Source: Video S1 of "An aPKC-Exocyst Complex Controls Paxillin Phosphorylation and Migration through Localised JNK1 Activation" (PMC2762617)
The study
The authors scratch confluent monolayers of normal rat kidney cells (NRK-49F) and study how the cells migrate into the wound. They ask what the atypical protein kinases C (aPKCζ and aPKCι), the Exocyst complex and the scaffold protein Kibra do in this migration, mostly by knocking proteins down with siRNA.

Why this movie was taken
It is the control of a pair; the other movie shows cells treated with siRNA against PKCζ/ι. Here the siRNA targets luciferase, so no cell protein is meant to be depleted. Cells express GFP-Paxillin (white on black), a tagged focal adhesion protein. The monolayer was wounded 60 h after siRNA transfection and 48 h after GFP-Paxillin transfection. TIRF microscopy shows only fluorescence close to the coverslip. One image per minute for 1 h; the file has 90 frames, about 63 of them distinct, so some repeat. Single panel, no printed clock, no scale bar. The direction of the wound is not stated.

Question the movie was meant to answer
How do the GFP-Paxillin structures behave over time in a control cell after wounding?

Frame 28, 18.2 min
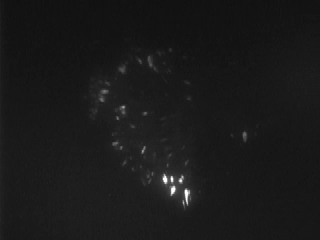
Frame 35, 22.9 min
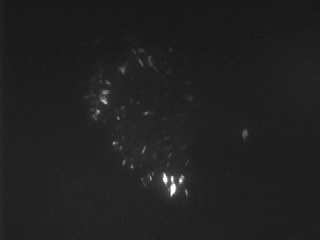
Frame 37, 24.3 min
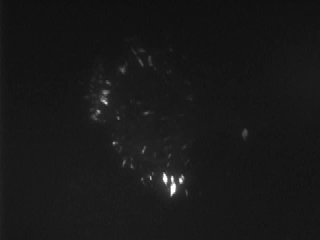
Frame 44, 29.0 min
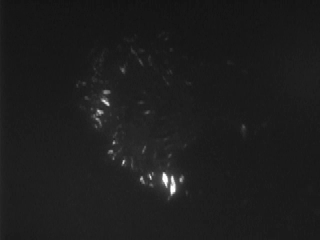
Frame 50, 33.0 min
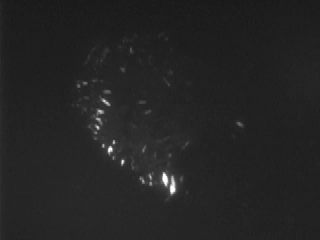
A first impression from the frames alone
The strongest adhesion is handed along the margin in steps, and each successor enlarges before its predecessor collapses. The frames show the same order twice. The neighbour of the tip plaque is already larger at about 20-22 min, and the tip plaque then loses most of its paxillin between 22.2 and 22.9 min. The pair beside the corner enlarges from 52.6 to 56 min, and the last large corner plaque then collapses between 56 and 58.7 min. In both cases the successor lies on the lobe-facing side, and the loss is abrupt and in place after a long bright life. In the middle step (43-49 min) one of the two large plaques fades while its neighbour becomes compact and stays bright. That adhesions grow under tension is established. It is an inference that load, or a limited paxillin pool, passes from one to the next and that a successor must be in place before release. If so, detachment at the side of the front may be triggered by mechanical succession rather than by adhesion age. aPKC loss could then block either successor growth or release, which would look alike as 'stable adhesions'.

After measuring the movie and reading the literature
One adhesion grows as its neighbour lets go
As one migrating cell withdraws a corner, its large anchoring spots dissolve in a rough outside-to-inside order while others grow, but a replacement clearly enlarging before the old anchor lets go fits only one of the three steps described.

Against the handover first: of the three steps named, one fits. The mechanism is untested, since no force, actin or edge marker was imaged and only one control cell exists.

The tapered lower corner of this cell carries its largest paxillin plaques, and they do disappear one after another while others grow. These are changes in distinct images, with opposite directions in the same frame.

In the first step the tip plaque starts to fall at 17.0 min and takes about 5.5 min; the reported 22.2-22.9 min is only its last fifth. Its neighbour accelerates at 17.2-17.5 min and grows during that loss, not before it, although both had grown slowly until then. In the middle step the plaque nearer the lobe is lost and the one nearer the corner survives, the opposite direction. In the last step a pair of plaques beside the corner accelerates at 52.3-53.0 min, and the corner plaque starts to fall somewhere between 48.5 and 54.3 min, so onset order is open; the pair's fast growth leads the fast loss by about a minute. A nearer plaque fell with the corner, and a remote one, about 80 px away, grew in step with the pair.

Across the cell, my first neighbour test missed the pair because its radius was too small. The wider test gives 4 of 12 control collapses with unusually large prior neighbour growth (mean rank 0.29), against 2 of 15 in the aPKC knockdown cell. This is a hint for the handover. It is weak: three of the collapses share one corner and one period, and the tip itself shows no excess. Growth during loss is not enriched near the collapsing plaque or cell-wide (low power), which also counts against load transfer after release.

The best reading is withdrawal of a corner while plaques toward the advancing lobe mature. Loss follows position for 8 corner plaques (23 of 27 pairs, p 0.012), but the inner ones break the order (1 of 5 pairs), and the lobe moves from x 115 to 57.

The source paper says only that the movies are compatible with aPKC control; Figures S9 and S10 count spots in fixed cells, and Figure 6 could not be rendered. Wave-like sequential growth of neighbouring adhesions is published. What remains new is the timing in one cell, and it does not establish an obligatory successor.

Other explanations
(a) A successor must enlarge before release, about 10%. For: step 3 rate lead; slow earlier growth of N; N's gain before most of L's loss. For: once the search radius is widened to include P (36 px; my first test at 28 px left P out), the control shows 4 of 12 collapses with top-10% prior neighbour gain, mean p 0.29, and 5 of 12, 0.30, at 45 px; N's collapse is p 0.09. Against: those low values include three collapses at 8-11 min that share the same brightening corner, so they are not independent; tip T gives 0.44-0.51 and L 0.62; direction reversed in the middle step. Planted gains of 3000 before loss were found in 8-9 of 12, so a large universal effect is unlikely.
(b) Load passed to other plaques during or after release, about 15%. For: N and L turn up at 17 min with T's decline. Against: during-loss neighbour gain is not enriched, 0-2 of 12 in the control (mean p 0.38-0.48), 1 of 15 in S2; Q is far away. Needs traction data.
(c) Limited paxillin pool, under 5%: not testable with clipped pixels and variable gain.
(d) Gain, focus, bleaching or repeated-frame artefact, under 5%: plaques change oppositely within the same frames and repeats were removed.

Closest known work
Nearest: PMC12494029 (opened, passages): adjacent adhesions at a protruding edge grow 'in a coordinated wave-like manner, one after another', with traction and FAK activity measured. Same: sequential growth of neighbours. Differs: no link to release of a predecessor. Left as new: only the timing of gain and loss at one withdrawing corner of one NRK cell.
PMC7283468 (opened, passages): model where force carried to neighbours compounds into collective rear rupture. Same: load passing on loss. Differs: neighbours rupture; it is a model.
PMC3136503 (opened, passages): EGFP-Paxillin TIRF in 3T3 cells; assembly, stable and disassembly phases, dismantling in the retracting tail. Same life cycle; neighbour timing not found in the passages read.
PMC5988567 (opened, passages): adhesion loss redistributes tension, but to cell-cell junctions.
PMC11217342 (opened, passages): a contractile burst triggers sliding and disassembly of single adhesions.

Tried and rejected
Repeated frames, drift and display gain as the cause: rejected. Saturation: clipped and area metrics agree, except N area in step 1. Neighbour test at 28 px seemed to show no excess, but excluded P; the wider rerun gives a weak pre-loss excess in the control, now reported. Earlier idea that release makes other plaques reinforce: not supported by the during-loss tests, one of them underpowered. First Q outline was misplaced, repeated in a check. Paxillin conservation: not testable with clipped pixels.

